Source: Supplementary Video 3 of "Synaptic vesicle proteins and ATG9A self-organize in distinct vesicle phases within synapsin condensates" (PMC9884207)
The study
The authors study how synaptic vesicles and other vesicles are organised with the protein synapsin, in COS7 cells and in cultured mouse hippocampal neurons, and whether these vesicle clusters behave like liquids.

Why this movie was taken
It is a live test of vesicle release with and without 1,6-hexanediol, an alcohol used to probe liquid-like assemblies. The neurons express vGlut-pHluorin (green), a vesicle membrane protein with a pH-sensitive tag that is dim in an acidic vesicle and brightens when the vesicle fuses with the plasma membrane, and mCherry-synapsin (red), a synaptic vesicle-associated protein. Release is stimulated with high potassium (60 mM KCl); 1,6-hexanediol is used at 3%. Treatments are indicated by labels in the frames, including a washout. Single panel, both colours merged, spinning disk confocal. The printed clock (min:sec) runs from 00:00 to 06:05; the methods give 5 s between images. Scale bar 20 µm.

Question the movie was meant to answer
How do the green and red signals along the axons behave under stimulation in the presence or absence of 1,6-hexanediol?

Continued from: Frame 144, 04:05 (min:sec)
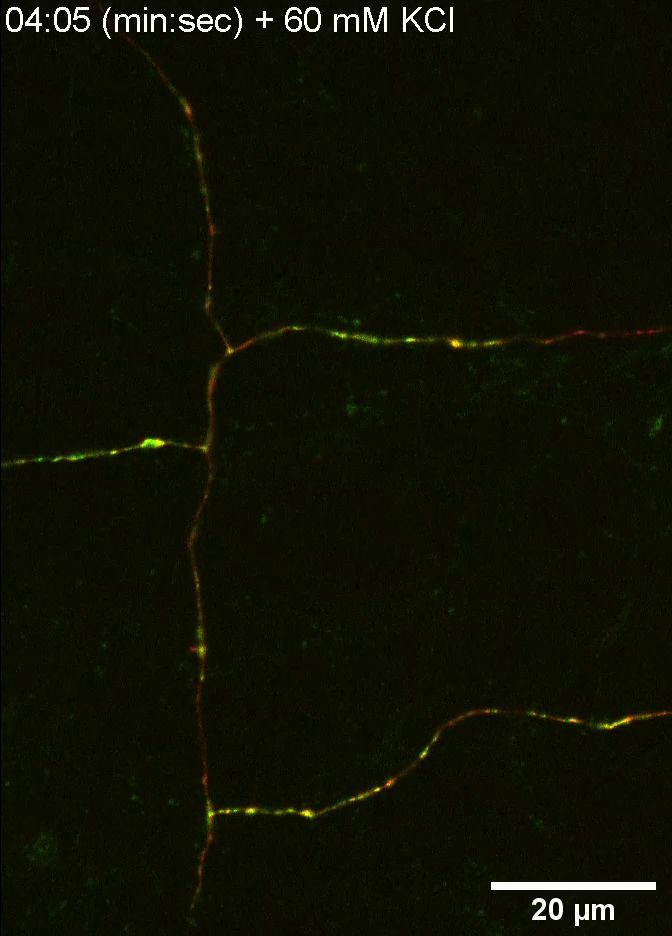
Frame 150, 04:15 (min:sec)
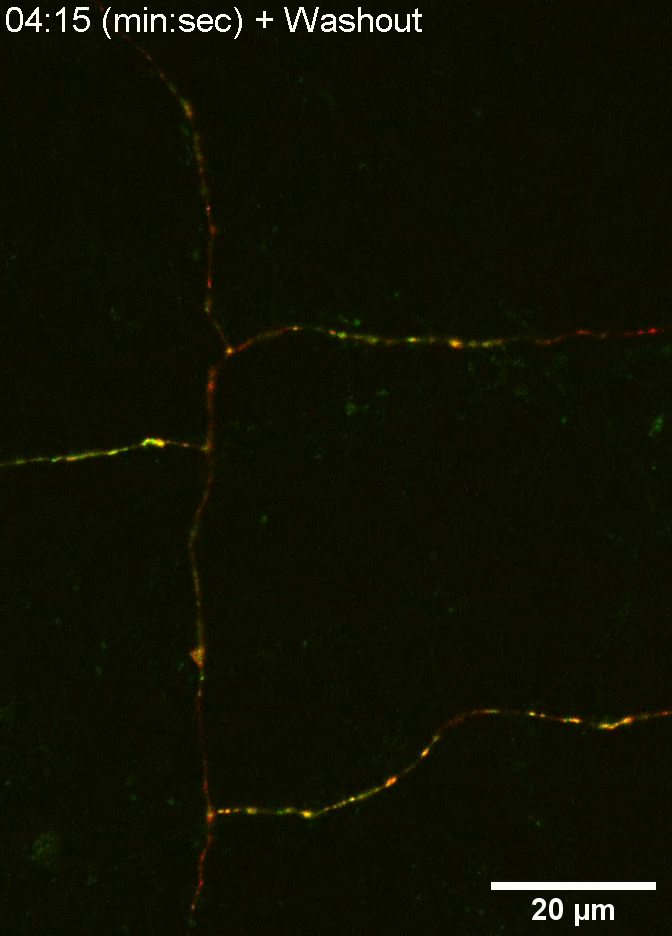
Synapsin reclusters faster as KCl is washed out, now with no hexanediol to remove. By 04:10, the first washout frame, mCherry-synapsin sharpens at the upper branch point, just below it and at the far end of the upper branch. By 04:15 the lower branch is more clearly beaded. Repolarisation should close calcium channels and let phosphatases restore synapsin's vesicle binding, so ending depolarisation may also have aided the first recovery. Unmasking by fading tag cannot fully explain this, because spots also sharpen where tag was already weak.

vGlut-pHluorin falls along the vertical axon and upper branch and shrinks within the large left-branch bouton, as expected if retrieval and reacidification now face little new fusion. Over 40% of the evoked signal present at 04:05 is lost in 10 s. Off-axon patches and axonal synapsin dim by about a tenth at the same step, so a slight focus change at solution exchange contributes only a minor part.

At a mid-vertical bouton, a small synapsin-containing side spur is replaced in the first washout frame by a triangular bulge carrying both markers. The change coincides with the solution exchange, so osmotic swelling, mechanical movement or a varicosity shifting into focus are at least as likely as membrane remodelling by vesicle cycling.

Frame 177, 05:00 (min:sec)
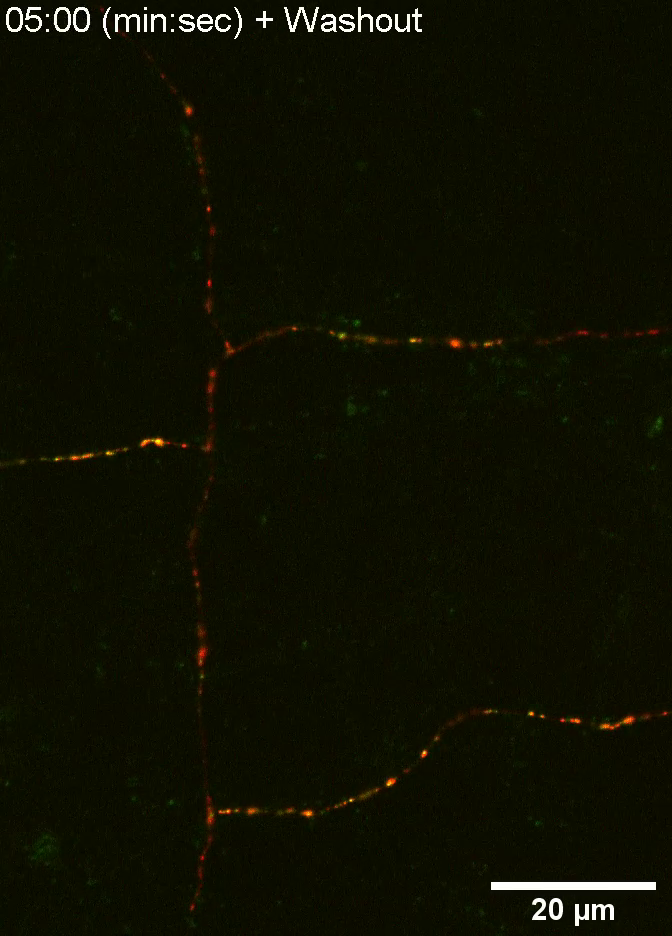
The axon is completing recovery from depolarisation: it retrieves and reacidifies vGlut while synapsin reassembles into clusters. vGlut-pHluorin falls gradually over these 45 s. The mid-vertical axon loses most of its tag by about 04:35, whereas the left branch and a few upper-branch boutons keep some at 05:00, perhaps because more vGlut was delivered there or a surface pool remains. Off-axon patches stay nearly constant, supporting quenching over defocus or bleaching.

mCherry-synapsin resolves into discrete spots on the mid-vertical axon mainly from 04:45, after most of the local tag has faded, so synapsin there may be binding newly retrieved vesicles. On the left branch it becomes beaded while tag is still bright, so full retrieval is not required. Darker gaps between spots indicate real concentration.

The travelling synapsin punctum on the lower vertical axon stops advancing and shuttles back and forth within about 2 µm above the lower branch point until about 04:55, as small vesicle packets moved by opposing motors could do.

The triangular bulge contracts from about 04:35 into a compact, synapsin-rich spot with little tag. Its widening was therefore reversible, consistent with temporary swelling or membrane expansion, though movement through focus remains possible.

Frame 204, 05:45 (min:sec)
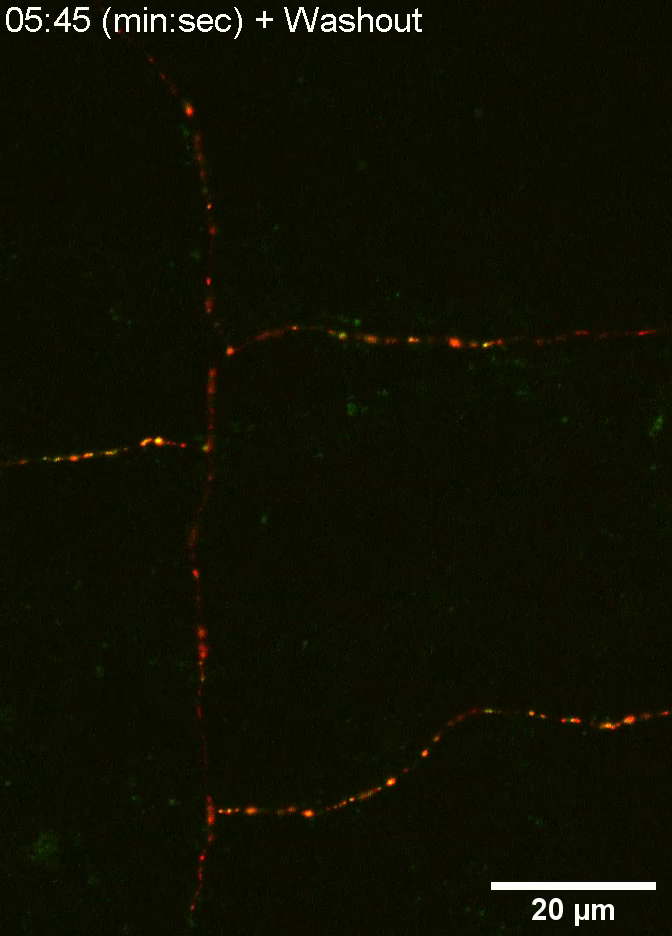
The axon is finishing recovery, with the remaining synapsin consolidating into fewer, more discrete clusters. At the upper branch point, a short mCherry-synapsin streak at 05:00 rounds up into one compact spot by 05:15 and then stays put. On the mid-vertical axon, two spots about 1.5 µm apart at 05:05 become one within 5 s, and its peak brightens by more than half by 05:15. Neighbouring clusters appear to merge, and the combined signal keeps growing, so the site probably also captures synapsin from its surroundings. Both fit a mobile, cohesive vesicle phase, but one cluster being transported onto the other would look the same at 5 s sampling.

vGlut-pHluorin declines only slowly now, mainly on the left and upper branches, where synapsin-rich boutons stand out with darker gaps between them. Most of the fall was therefore over by 05:00. The tag that remains is still nearly twice its level at rest, and more than three times on the left branch, so a resting surface pool alone does not account for it; slower or incomplete retrieval or reacidification of vGlut delivered by the two stimuli is more likely. After 05:20 the pattern is nearly steady, suggesting that the axon is settling, although some stretches of the vertical axon remain diffuse.

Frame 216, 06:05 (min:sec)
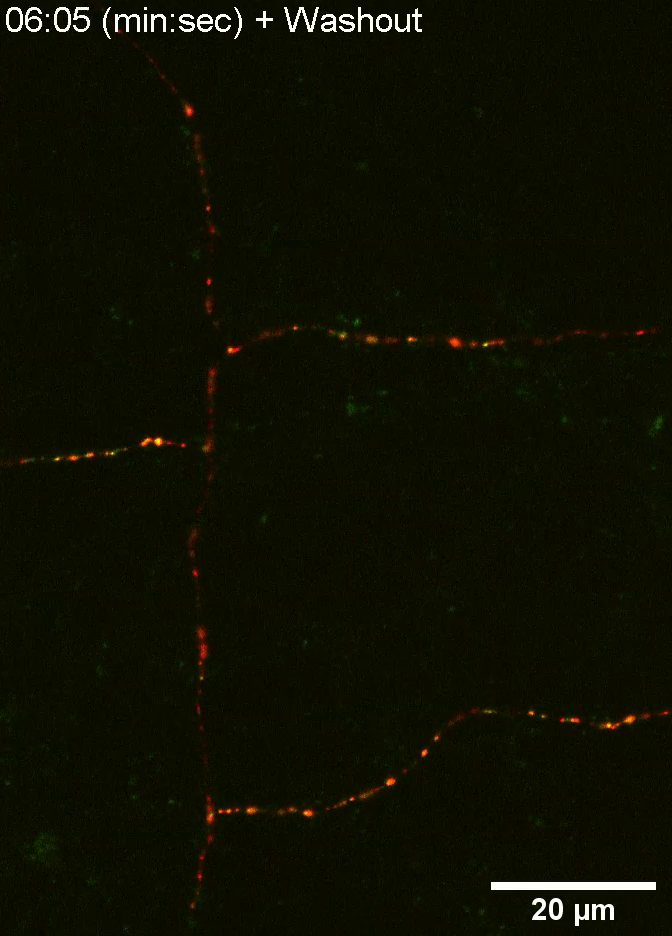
The axon has largely settled into its post-stimulus state, with synapsin reclustered and most of the evoked vGlut signal quenched again. vGlut-pHluorin barely changes over these 20 s and has levelled off at about twice its resting value, most strongly on the left branch, so some vGlut probably stays on the surface or in compartments that have not reacidified.

A few synapsin clusters still move. The compact mCherry-synapsin spot at the upper branch point, steady until 05:45, extends into the upper branch from about 05:50 and is clearly elongated by 06:05. Synapsin, perhaps with vesicles, is probably spreading or being transported out of that cluster. Just below the lower branch point, two small adjoining spots draw into one brighter spot by 05:55. Even at rest these assemblies stay deformable. Some stretches of the vertical axon remain diffuse and bouton contrast is still below its starting level, so recovery is uneven.

Across the movie, hexanediol dispersed synapsin without widespread net fusion, whereas KCl loosened it during fusion, and both effects largely reversed. KCl also evoked fusion during hexanediol, though only about a quarter as much as KCl alone, so tight synapsin clustering is not strictly required for release; how far the vesicles themselves dispersed cannot be read from this tag.

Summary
Presynaptic boutons hold synaptic vesicles in synapsin-rich clusters. Depolarisation fuses vesicles, exposing vGlut-pHluorin to neutral medium, then retrieval and reacidification quench it. At rest (00:00) mCherry-synapsin was punctate and vGlut-pHluorin mostly dim. Hexanediol spread synapsin into the shaft, abruptly by 00:10 and then slowly to about 01:05, with no axon-wide vGlut-pHluorin rise and no loss of total synapsin. Adding KCl at 01:10 nevertheless brightened many former bouton sites and flattened synapsin further; the tag fell partly by 02:05. At washout (02:10) synapsin re-formed puncta within about 5 s on the lower branch, and the tag faded over tens of seconds. KCl alone at 03:10 evoked a brightening about four times larger and more widespread, peaking at 03:15–03:20, and synapsin loosened without hexanediol. The tag was falling and synapsin partly reclustering by 04:05, before washout began at 04:10; synapsin then reclustered, and the pattern was nearly steady from 05:20 to 06:05, with tag about twice its resting level. Weak, reversible interactions, probably tuned by calcium-dependent phosphorylation, could explain the synapsin behaviour; known retrieval pathways could explain the tag's fall.

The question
Partly answered. KCl raises vGlut-pHluorin both with hexanediol (01:10–01:35) and without it (03:10–03:20), so vesicles can fuse while synapsin is dispersed, and the tag falls after both washouts (02:10–02:50; 04:10–05:00). The evoked rise with hexanediol is only about a quarter of that with KCl alone, so release persists but appears reduced; KCl came in a fixed order on one axon, so stimulus history could contribute. Hexanediol alone disperses synapsin without widespread net fusion (00:10–01:05). KCl alone also loosens synapsin, less completely (03:15–03:35), and synapsin reclusters after each washout (02:50, 06:05). Quenched tag cannot reveal whether vesicles dispersed with synapsin. In the paper's companion neuron movie, however, the integral vesicle protein SCAMP5 spreads and reclusters together with synapsin, and in fixed neurons hexanediol disperses VGLUT1 less than synapsin and leaves bassoon in place (PMC10209458). Vesicles therefore probably disperse in part while release sites persist.

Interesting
First, hexanediol's effect on release was uneven. KCl alone evoked ten times more tag than KCl with hexanediol on the upper vertical axon and about five times more on the upper and lower branches, but less than twice as much on the left branch and mid-vertical axon. Hexanediol may impair release where vesicles disperse most, or reduce calcium entry. The difference is clear, its cause uncertain; reversing the drug order with calcium imaging and an ammonium chloride pulse to reveal total tag would test this.

Second, synapsin clusters re-formed mostly at or near their original sites but were redistributed and mobile. Puncta at and above the left branch point returned dimmer, with small extra clusters between them, while the upper branch point gained a prominent spot (00:00 versus 06:05). One punctum travelled about 4 µm toward the lower branch point at 0.16 µm/s (03:40–04:05) and then shuttled, and two mid-vertical clusters appeared to merge (05:05–05:10). Vesicles may be redistributed between boutons. I am fairly confident of the pattern, though not that vesicles moved; active-zone labelling and a pH-insensitive vesicle marker would help.

Third, a spur appeared beside a mid-vertical bouton at 03:10, became a triangular bulge at 04:10 and contracted from about 04:35. Both steps fell in the frame of a solution exchange, so osmotic or mechanical change, or motion through focus, is at least as likely as membrane added by fusion; confidence is low. Membrane-dye z-stacks with endocytosis blocked would distinguish these.

